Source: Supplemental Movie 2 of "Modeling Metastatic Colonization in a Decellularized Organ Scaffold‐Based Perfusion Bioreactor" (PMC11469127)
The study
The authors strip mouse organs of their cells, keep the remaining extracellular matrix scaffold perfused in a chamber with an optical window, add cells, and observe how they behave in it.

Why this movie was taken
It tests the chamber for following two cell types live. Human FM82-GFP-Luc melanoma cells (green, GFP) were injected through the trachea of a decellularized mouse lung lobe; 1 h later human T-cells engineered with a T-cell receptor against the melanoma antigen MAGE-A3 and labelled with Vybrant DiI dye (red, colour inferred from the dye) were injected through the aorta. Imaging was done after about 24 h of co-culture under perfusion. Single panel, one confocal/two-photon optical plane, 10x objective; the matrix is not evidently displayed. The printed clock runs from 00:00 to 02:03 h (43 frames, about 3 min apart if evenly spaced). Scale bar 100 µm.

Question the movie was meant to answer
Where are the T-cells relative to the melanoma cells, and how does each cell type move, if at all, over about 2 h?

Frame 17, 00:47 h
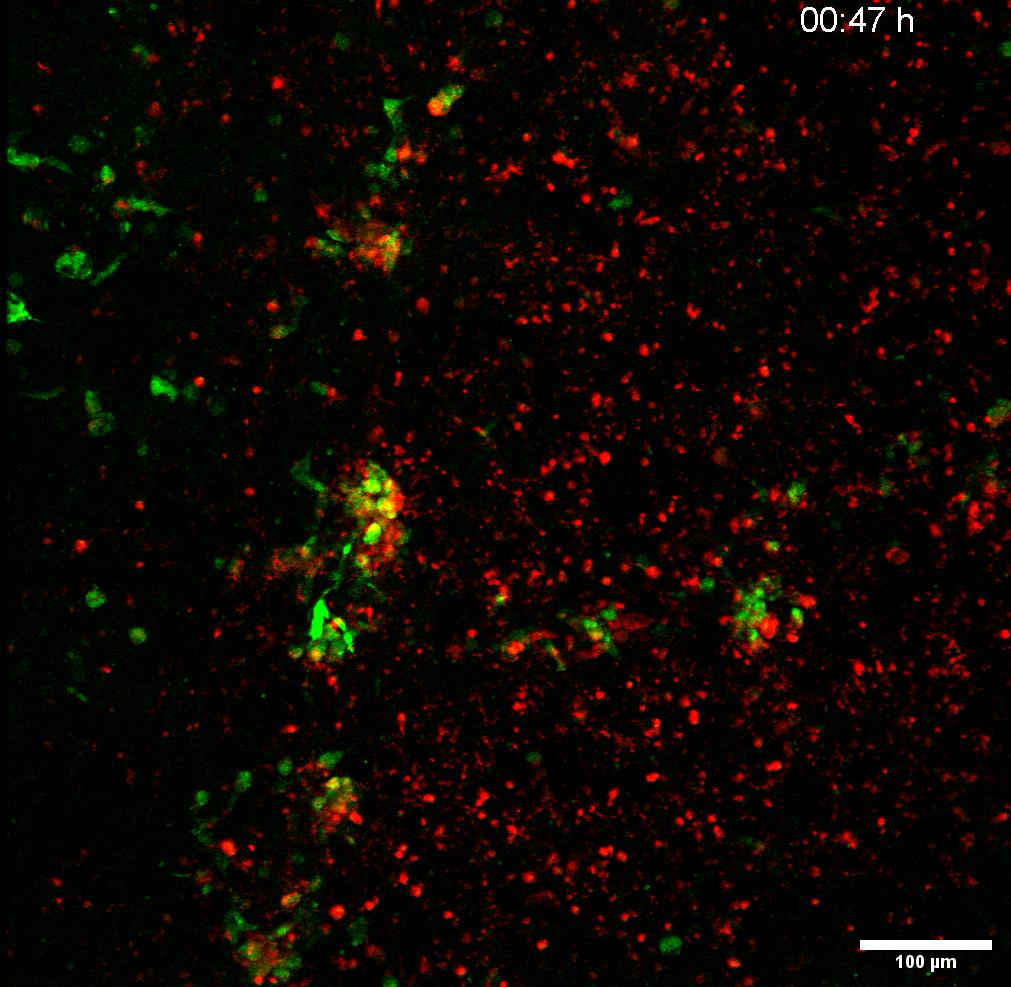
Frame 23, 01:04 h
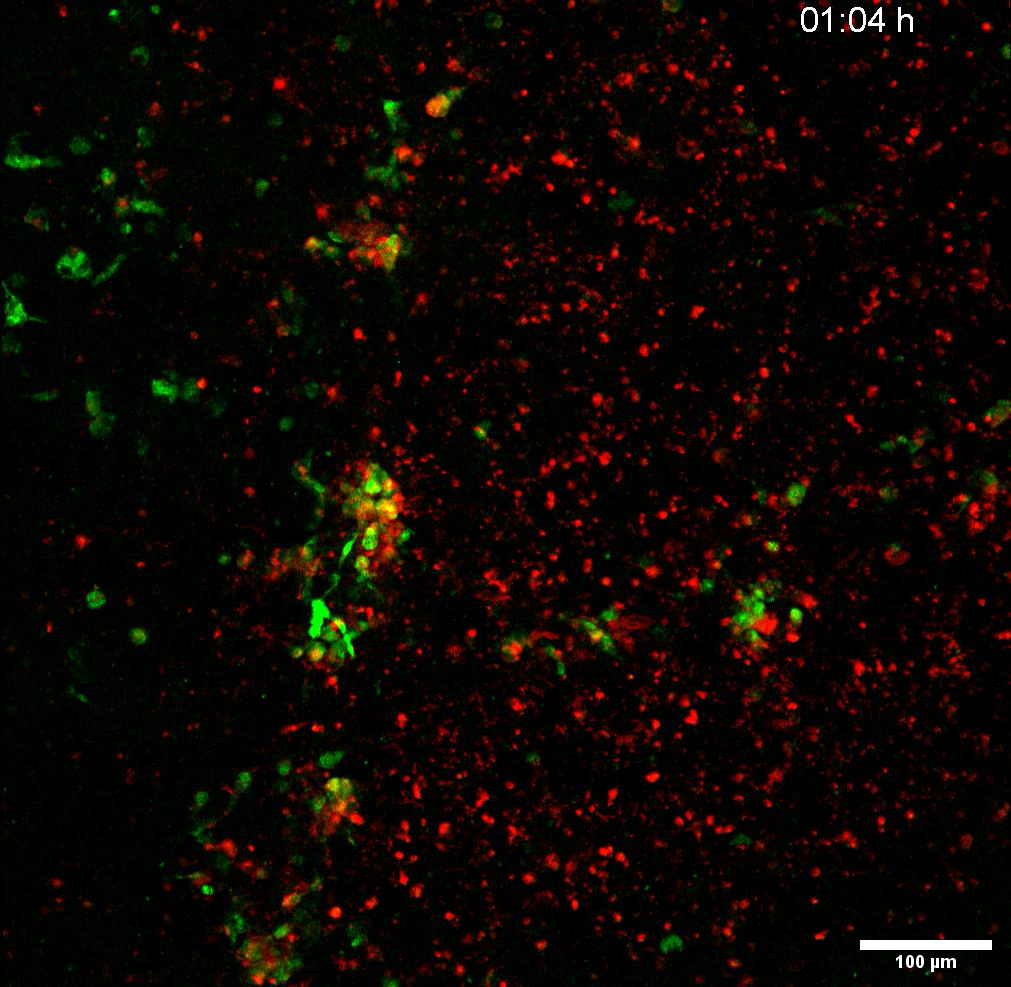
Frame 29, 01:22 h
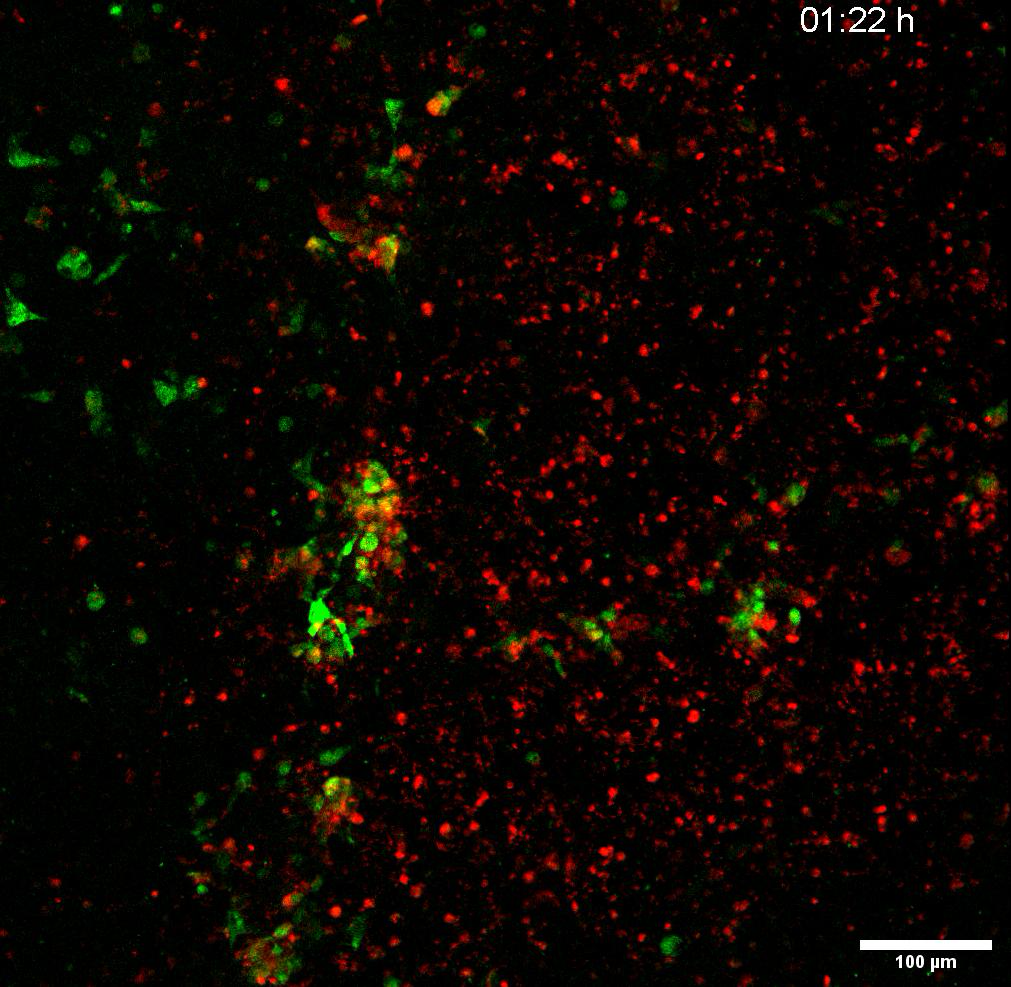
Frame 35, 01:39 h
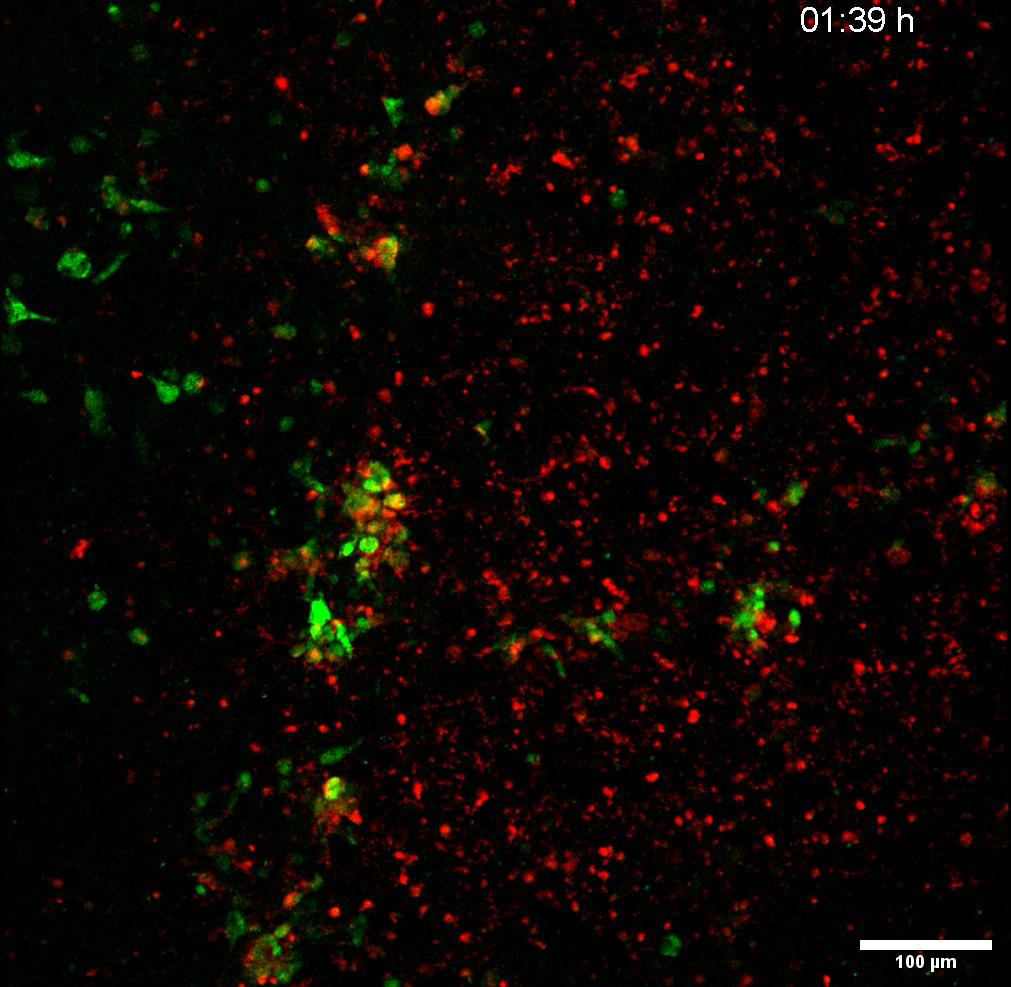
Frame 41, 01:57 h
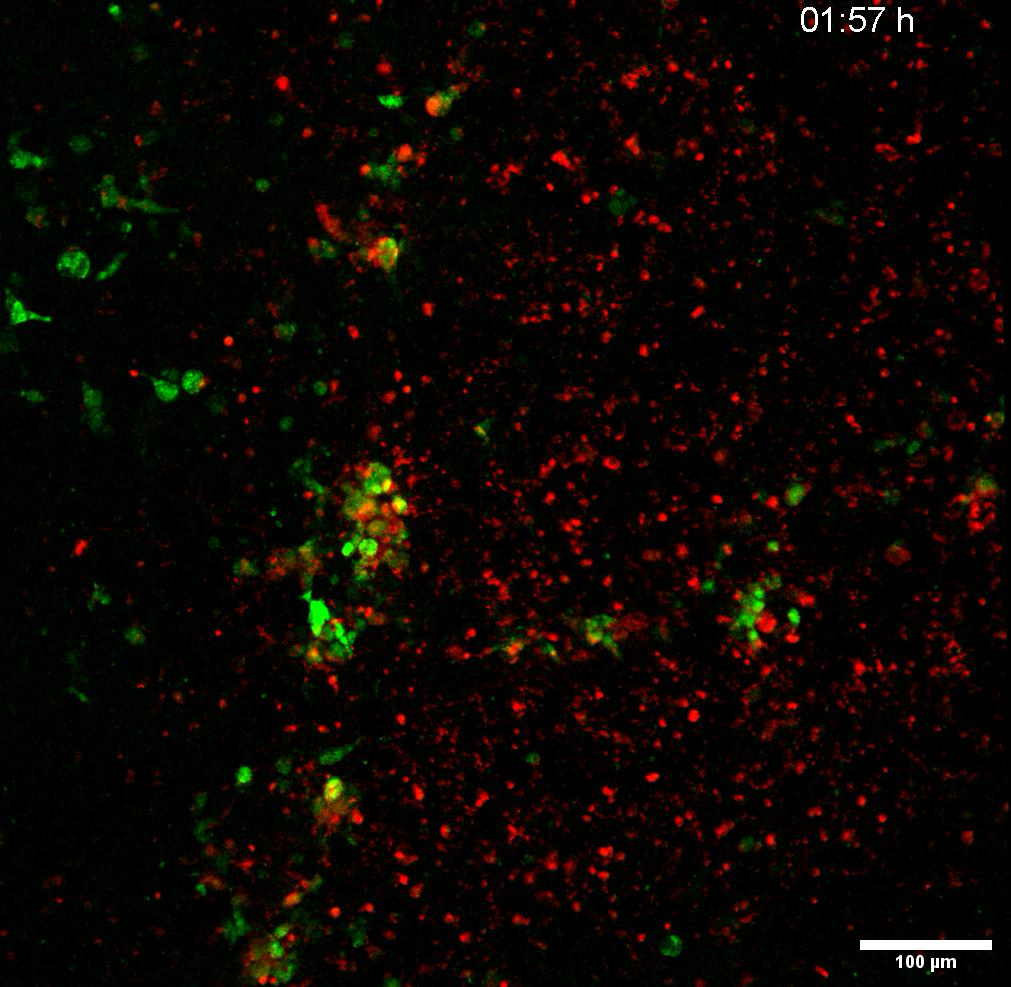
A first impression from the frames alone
Motile T-cells may be concentrated in the sparse region, as if only crawlers get there. Seen: the clearest crawler (about 90 µm, near 3 µm/min, 00:35-01:07), a stop at a melanoma process (01:22-01:25), a shape-changing mover and late arrivals (00:47, 01:22, 02:00) all lie in sparse matrix. In dense tissue about nine in ten trackable bodies hold still. Inference: perfusion may have left most T-cells lodged in the dense territory, while the sparse territory is reached mainly by active migration, so two populations (trapped and infiltrating) would be separated in space. Sparse cells are also easier to follow, so detection bias could create the pattern.

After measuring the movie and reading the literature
Crawling T-cells are not confined to sparse tissue
In one movie, a handful of T-cells crawl through thinly populated tissue, but crawlers are no more numerous per unit area there than in crowded tissue; they may form a larger share there only because fewer cells sit still around them.

Two things cannot be tested here: how T-cells reached the sparse tissue, and why most bodies are still. There is one plane, no matrix, vessel or viability channel, no fixed T-cells, and one bioreactor. The test the first reader proposed, moving share per trackable body, leans toward the reader and against me, though not securely.

What is seen: crawlers do move through the T-cell-poor left side. The main one travels 130 µm net in frames 13-29 at 2.9 µm/min, and earlier fragments probably trace it to the edge of the T-cell-rich tissue. A body stops by a melanoma process, and others change shape or appear from out of plane.

Crawlers are not gathered there. With annotation excluded, strict tracking finds 2 left movers, probably one cell, and 19 right movers; after subtracting shuffled-frame false tracks, 1.5 against 5.4 per 100,000 µm2 (p=0.08). Three looser rules find 4-6 left and 24-45 right, again with no left excess. Crawlers in dense tissue are visible by eye. Bright simulated movers were recovered in 8 of 10 sparse and 22 of 22 dense cases; dim ones in 10 of 10 and 16 of 23, so dim dense movers are under-counted.

Nor do all sparse bodies crawl: 15 of 21 long-tracked ones stay within 5 µm, against 76% of 967 in dense tissue. They might have crawled in earlier.

Against my reading, movers per resident body are higher on the left under every rule, 0.09-0.23 against 0.05-0.08, with p from 0.002 to 0.34 depending on rule and correction; one left cell counts twice. Bright sparse bodies also persist less at 9 minutes, 0.71 against 0.90. An earlier count of mine included a false sparse patch beside the scale bar and was replaced.

I favour a motile minority in both zones, with a larger left share because still bodies are few there (0.55). True selective infiltration stays open (0.2). Depth is also open: DiI and GFP were excited by different lasers in one plane.

The source paper already reports single migrating T-cells, few of them persistent, and Figure 4b draws the left-hand crawler among short tracks in the dense area. Figure 1 and the supplement add no T-cell data. It does not compare zones. The nearest outside paper opened, PMC4600956, shows T-cell motility differing with measured collagen density in human tumour slices. What is new here is one weak zonal count. A z-stack with vessel stain and fixed T-cells would decide.

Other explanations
1. True segregation, lodged cells right and selective crawling infiltration left. For: higher nominal moving share and turnover; 1 cell followed from dense edge into sparse zone; still sparse bodies could be earlier crawlers now at rest. Against: 19 strict movers lie in the right zone and none of four rules gives a left excess per area; only 1 entry followed. 0.2.
2. Detection bias. For: shuffled movies produce false right movers, 1.4 on average under the strict rule and 8-26 under looser ones; dim simulated movers recovered 16 of 23 dense against 10 of 10 sparse. This would hide dense movers and so lower the true left-right difference in share. Against: crawler-bright movers recovered 22 of 22 dense. Contributor; 0.1 as sole cause.
3. Optics or depth. For: DiI excited by a white-light laser, GFP two-photon, one 2D plane; sparse bodies dimmer (median 26 v 41); out-of-plane arrivals. Against: 99th percentile brightness equal (150 v 154). 0.1.
4. Passive carriage by flow. Against: about 3 µm/min, shape change, different directions. <0.05.

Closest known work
PMC11469127 (source; passages opened): same movie, same few persistent crawlers and low-displacement majority; no zonal comparison. PMC4600956 (passages opened), nearest outside paper: resident CD8 T-cells in human lung and ovarian tumour slices move faster in loose than dense collagen, and in lung faster in tumour islets than stroma (6.53 v 3.27 µm/min), where CD8 cells are few in some tumours. Same: motility differs between zones. Differs: living tumours, collagen imaged, many cells; its dense-collagen areas hold fewer T-cells, whereas 'dense' here means many T-cells and matrix is unseen. PMC6510777 (passages opened): densely packed T-cells in microchannels followed by PIV because single-cell tracking was difficult; artificial channels, no sparse/dense comparison of this kind. Left as new: only the zonal count in this one movie, which is weak. Searches 15, 23, 26 (titles and openings) gave no T-cell study in decellularized lung.

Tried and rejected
All-body nearest linking gave equal time-weighted moving fractions, 2.7%, 2.7%, 2.6%, but many dense movers there are link errors. Residual tracking at thresholds 25 and 40 rejected for dense counts because shuffled movies give about as many movers (63 real v 67-92; 38 v 27-29). Link limit 12 loses fast cells (recovery 0.52-0.76 sparse). Density-defined zones: sparse 2, dense 21; per-body p=0.05 strict, 0.0006-0.005 looser; superseded by fixed zones because scale-bar masking made a false sparse area. My earlier 'evenly spread' wording withdrawn: the strict estimates rise from left to right. My earlier statement that still sparse bodies rule out crawling arrival also withdrawn. False dense counts varied with the shuffle (8.3, 3.0, and 1.4 for the right zone). First injection script gave no output.

